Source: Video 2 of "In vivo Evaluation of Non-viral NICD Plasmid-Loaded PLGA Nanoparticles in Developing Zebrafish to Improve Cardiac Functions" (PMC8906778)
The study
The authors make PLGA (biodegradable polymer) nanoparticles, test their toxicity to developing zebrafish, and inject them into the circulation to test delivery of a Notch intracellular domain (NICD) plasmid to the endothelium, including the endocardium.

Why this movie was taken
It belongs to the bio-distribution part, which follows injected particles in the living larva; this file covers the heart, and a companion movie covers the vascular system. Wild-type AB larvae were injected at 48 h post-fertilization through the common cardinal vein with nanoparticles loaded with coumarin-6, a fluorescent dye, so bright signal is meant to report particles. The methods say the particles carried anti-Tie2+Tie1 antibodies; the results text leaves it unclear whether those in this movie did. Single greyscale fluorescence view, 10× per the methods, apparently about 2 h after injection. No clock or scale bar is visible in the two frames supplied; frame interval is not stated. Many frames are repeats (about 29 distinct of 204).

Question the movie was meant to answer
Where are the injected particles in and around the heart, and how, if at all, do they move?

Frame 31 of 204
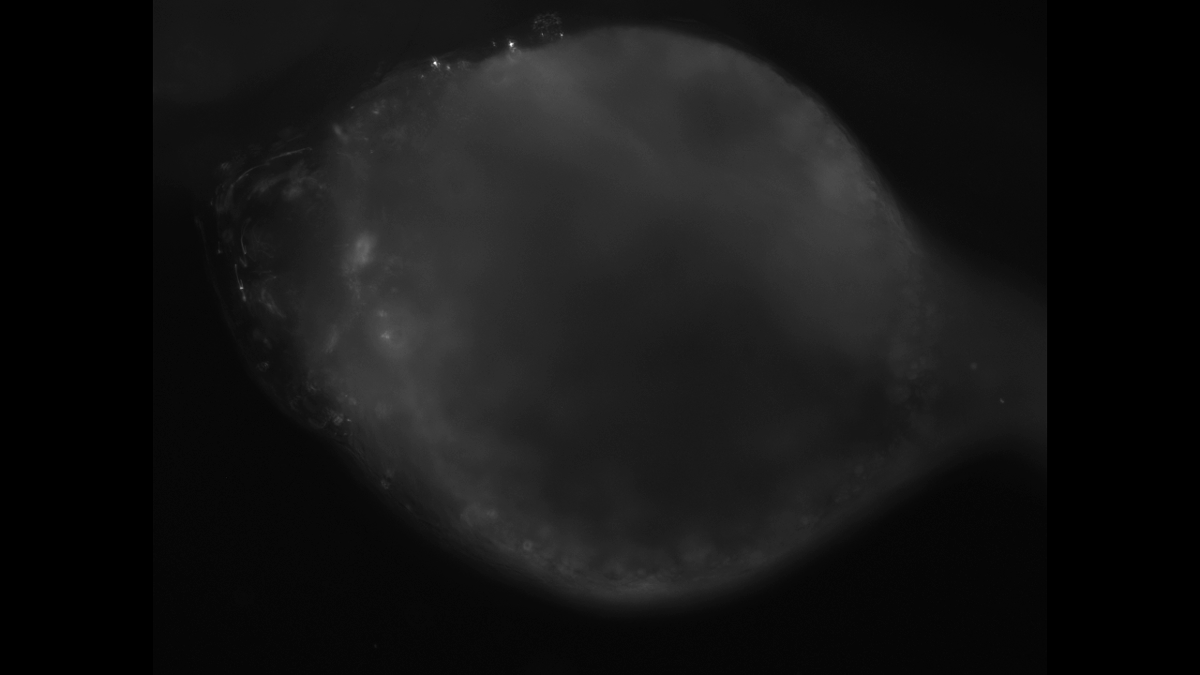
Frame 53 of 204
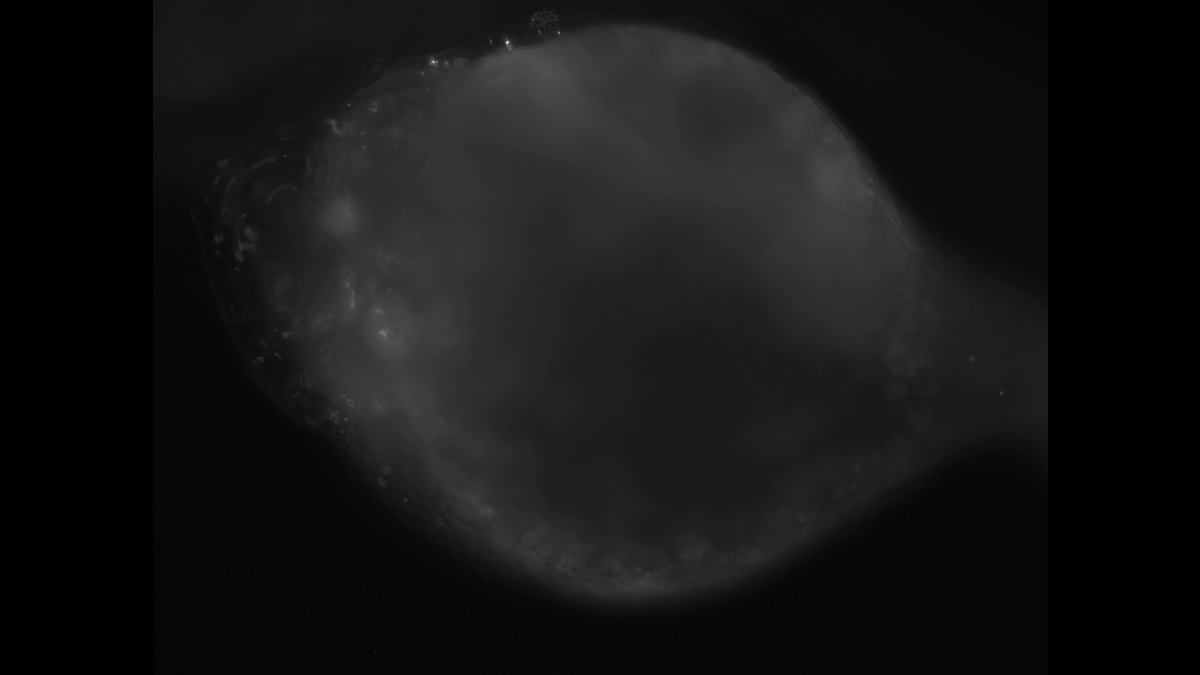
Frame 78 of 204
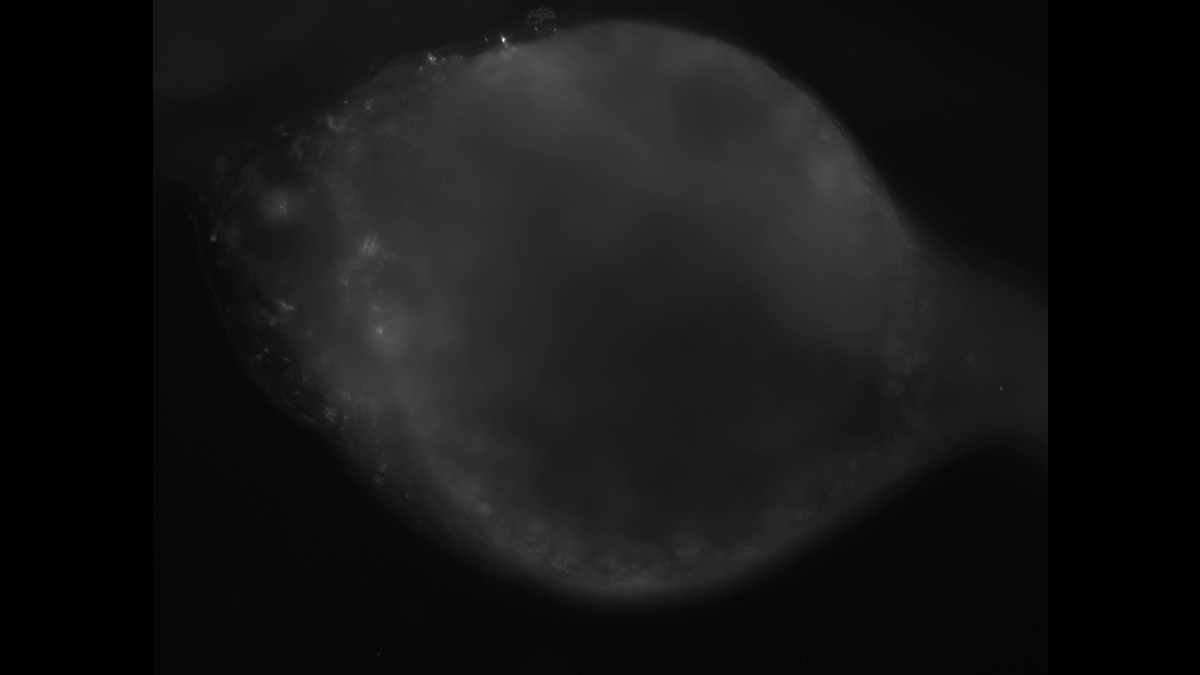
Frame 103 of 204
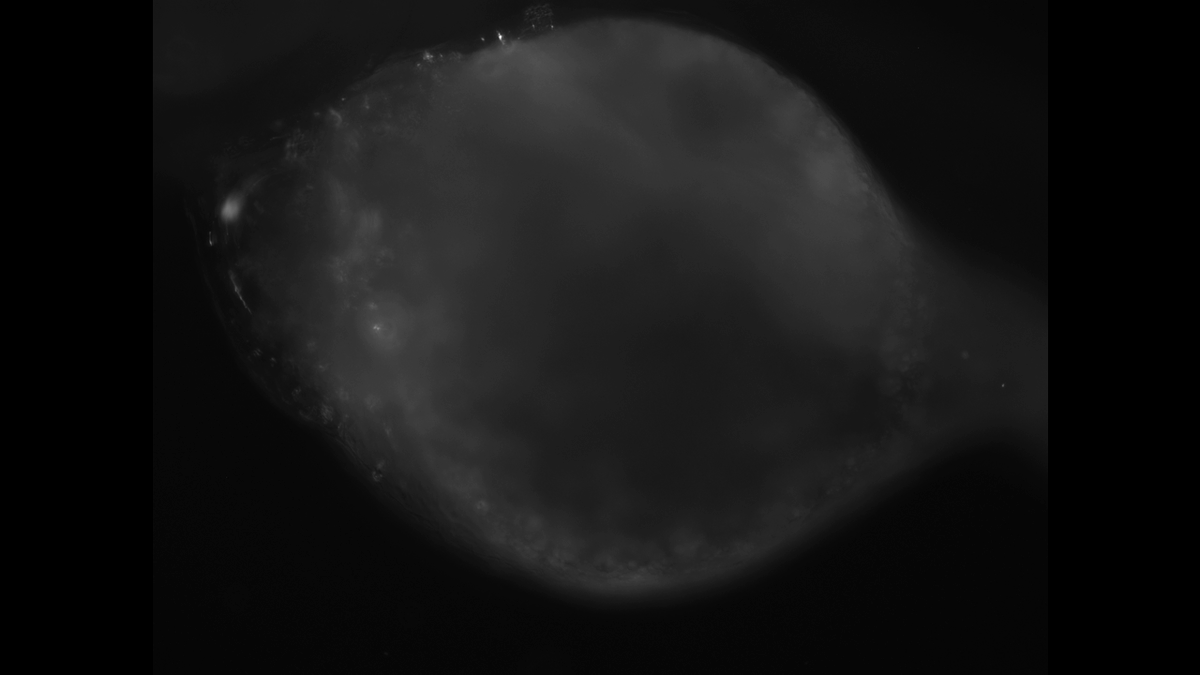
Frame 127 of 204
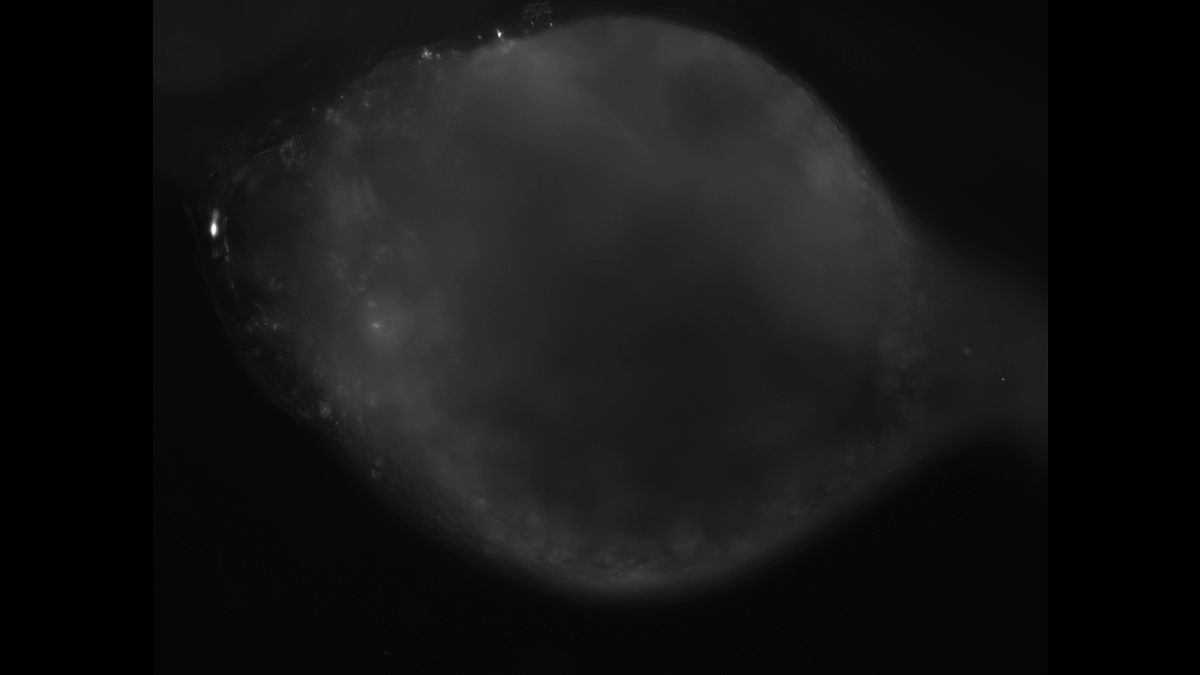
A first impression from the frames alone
Labelled groups stay beside the heart over many rhythm cycles, which does not fit blood passing through a chamber. Frames: the same patch can be followed through almost every distinct image, and it circles the heart region without leaving. From about frame 103 its motion alternates image by image. Inference: if that alternation is the heartbeat, each image interval holds half a beat plus a whole number of beats. The patch would then stay for at least about a dozen beats. Established knowledge: a cell or clump in a chamber is normally ejected within a beat or a few. Pericardial fluid therefore becomes the likelier carrier, which challenges the caption's reading of circulation inside the heart and raises leakage at injection.

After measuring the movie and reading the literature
"Endocardium-rolling" particles seem to circle outside the heart
In one movie that a nanoparticle paper offers as particles rolling along the inner lining of a larval zebrafish heart, the bright clump stays beside the heart for roughly 14 beats, and for the later part of its track it lies where the paper's own picture shows the fluid-filled sac around the heart and not the chamber.

The tests that would settle this, a chamber reporter, depth and a deliberate pericardial injection, cannot be run on this file. What follows concerns one clump in one larva.

A vein-injected particle should visit the heart only briefly. Here a bright clump stays beside it in 29 of 29 distinct images, passing from the yolk side, over the top and down along the outer side, about half a turn. A second group follows the first part of that route. Displacement vectors mostly turn the same way, although 8 of 33 early ones do not at lag 2. The paper's figure stamps this clump from 0.2 to 5.8 s, so each image lasts 0.2 s. The clump also moves to and fro image by image, sideways to its path early and along it later. That implies 150 beats per minute if not aliased, or about 14 beats. The observation is real, though the loop is not completed.

Long residence alone does not put the clump outside the heart: a particle stuck to the lining could also linger, and the paper reads it so, as rolling slowed by binding. Position is the better evidence. The authors' bright-field panel labels the ventricle and shows a clear gap to the body wall. Aligned by eye-read landmarks, the clump lies outside that ventricle in 24 of 29 images and in 17 of 17 late ones, 29-47 px away. Landmark errors of 16 px leave all 17 outside in 95% of trials, 24 px in 86%. Away from the clump, moving bright pixels are far rarer inside the outline than around it, unless the outline is shifted 30 px.

Some measurements count the other way. Five early, defocused images overlap the ventricle in projection, so that stretch could be above, below or inside. Sideways pulsation of 1-1.6 px is present through image 17; narrow sliding therefore holds only for images 18-25 and is weak evidence against wall contact. My first report overstated it.

I conclude, at about 0.75, that the late track is pericardial. That the beat drives the fluid, and how material entered, by puncture leakage or across vessels, are untested. The clump may be dye-laden cells. The tail movie shows labelled material reaching blood.

Beat-driven pericardial flow carrying cells is established; PMC6633599 is the nearest paper I opened. What remains new is the cargo and a likely correction: this movie and Fig. 3 probably do not show endocardial contact. The gene-expression results are not addressed.

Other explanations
1. Rolling on the endocardium, the paper's reading (about 0.13). For: slow beat-linked motion beside a curved boundary, and sideways pulsation in images 1-17. Against: 17 of 17 late images outside the paper's ventricle outline.
2. Recirculation inside an enlarged or poorly ejecting chamber, e.g. atrium (about 0.07). For: no lumen reporter; 5 of 29 images overlap the ventricle outline in projection; the early half could run in the atrium. Against: the left arm runs near the body wall, where the bright-field panel shows a gap.
3. Flow in a vein over the yolk or body wall (about 0.03). For: the common cardinal vein crosses the anterior yolk (established knowledge). Against: the path continues over the heart and down the far side.
4. Cells or debris that took up dye, still pericardial: cargo open. Coumarin-6 release from PLGA is reported (PMC8399891, abstract only).
5. Artefact of drift, repeats or splicing (<0.02): drift is smooth without alternation and was removed; repeats collapsed.

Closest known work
Nearest opened: PMC6633599 (passages): the heartbeat generates a pericardial fluid flow that washes proepicardial cells into the cavity; same compartment and driver, similar age (52-60 hpf). Left as new: only the cargo (injected fluorescent material) and the re-reading of this movie.
PMC4048602 (opened): tcf21+ cells and aggregates moving within the pericardial space, 74-120 hpf; different cargo, older.
PMC7754311 (opened): released proepicardial cells are advected around the beating heart.
Peralta et al. 2013, Curr Biol: primary source for heartbeat-driven pericardiac fluid forces, known only through citations; not opened.
PMC6759355 (opened): blood-injected trypanosomes reach the heart cavity from 1 dpi; shows vessel-to-cavity passage, of motile parasites, and describes that cavity as without hydrodynamic flow, which differs from this reading.
PMC11769151 (opened): duct-of-Cuvier injection, outcomes pooled as 'heart or pericardium', one parasite on the atrial pericardium; same route, no circling cargo.
PMC8399891 (abstract only): coumarin-6 leaves PLGA quickly in albumin.
None found, in 10 searches, that re-reads this movie or reports vein-injected nanoparticles circling in the pericardium.

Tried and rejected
'No alternation in early images' and 'little sideways swing', both in my first report: wrong for images 1-11 and 12-17, where sideways alternation is 1-1.6 px. Whole-region period-2 test: no dip at lag 2 in any region, so the rhythm is seen only in the tracked patch. Signed alternation maps: the patch's travel also marks the control map, so unused. No chamber wall could be traced in fluorescence. Video 1 lag test: difference grows smoothly, no alternation. Scale: Fig. 3's bar implies about 2 um/px by my reading, making the yolk about 1.3 mm, implausible at this age; distances are in pixels (inference).

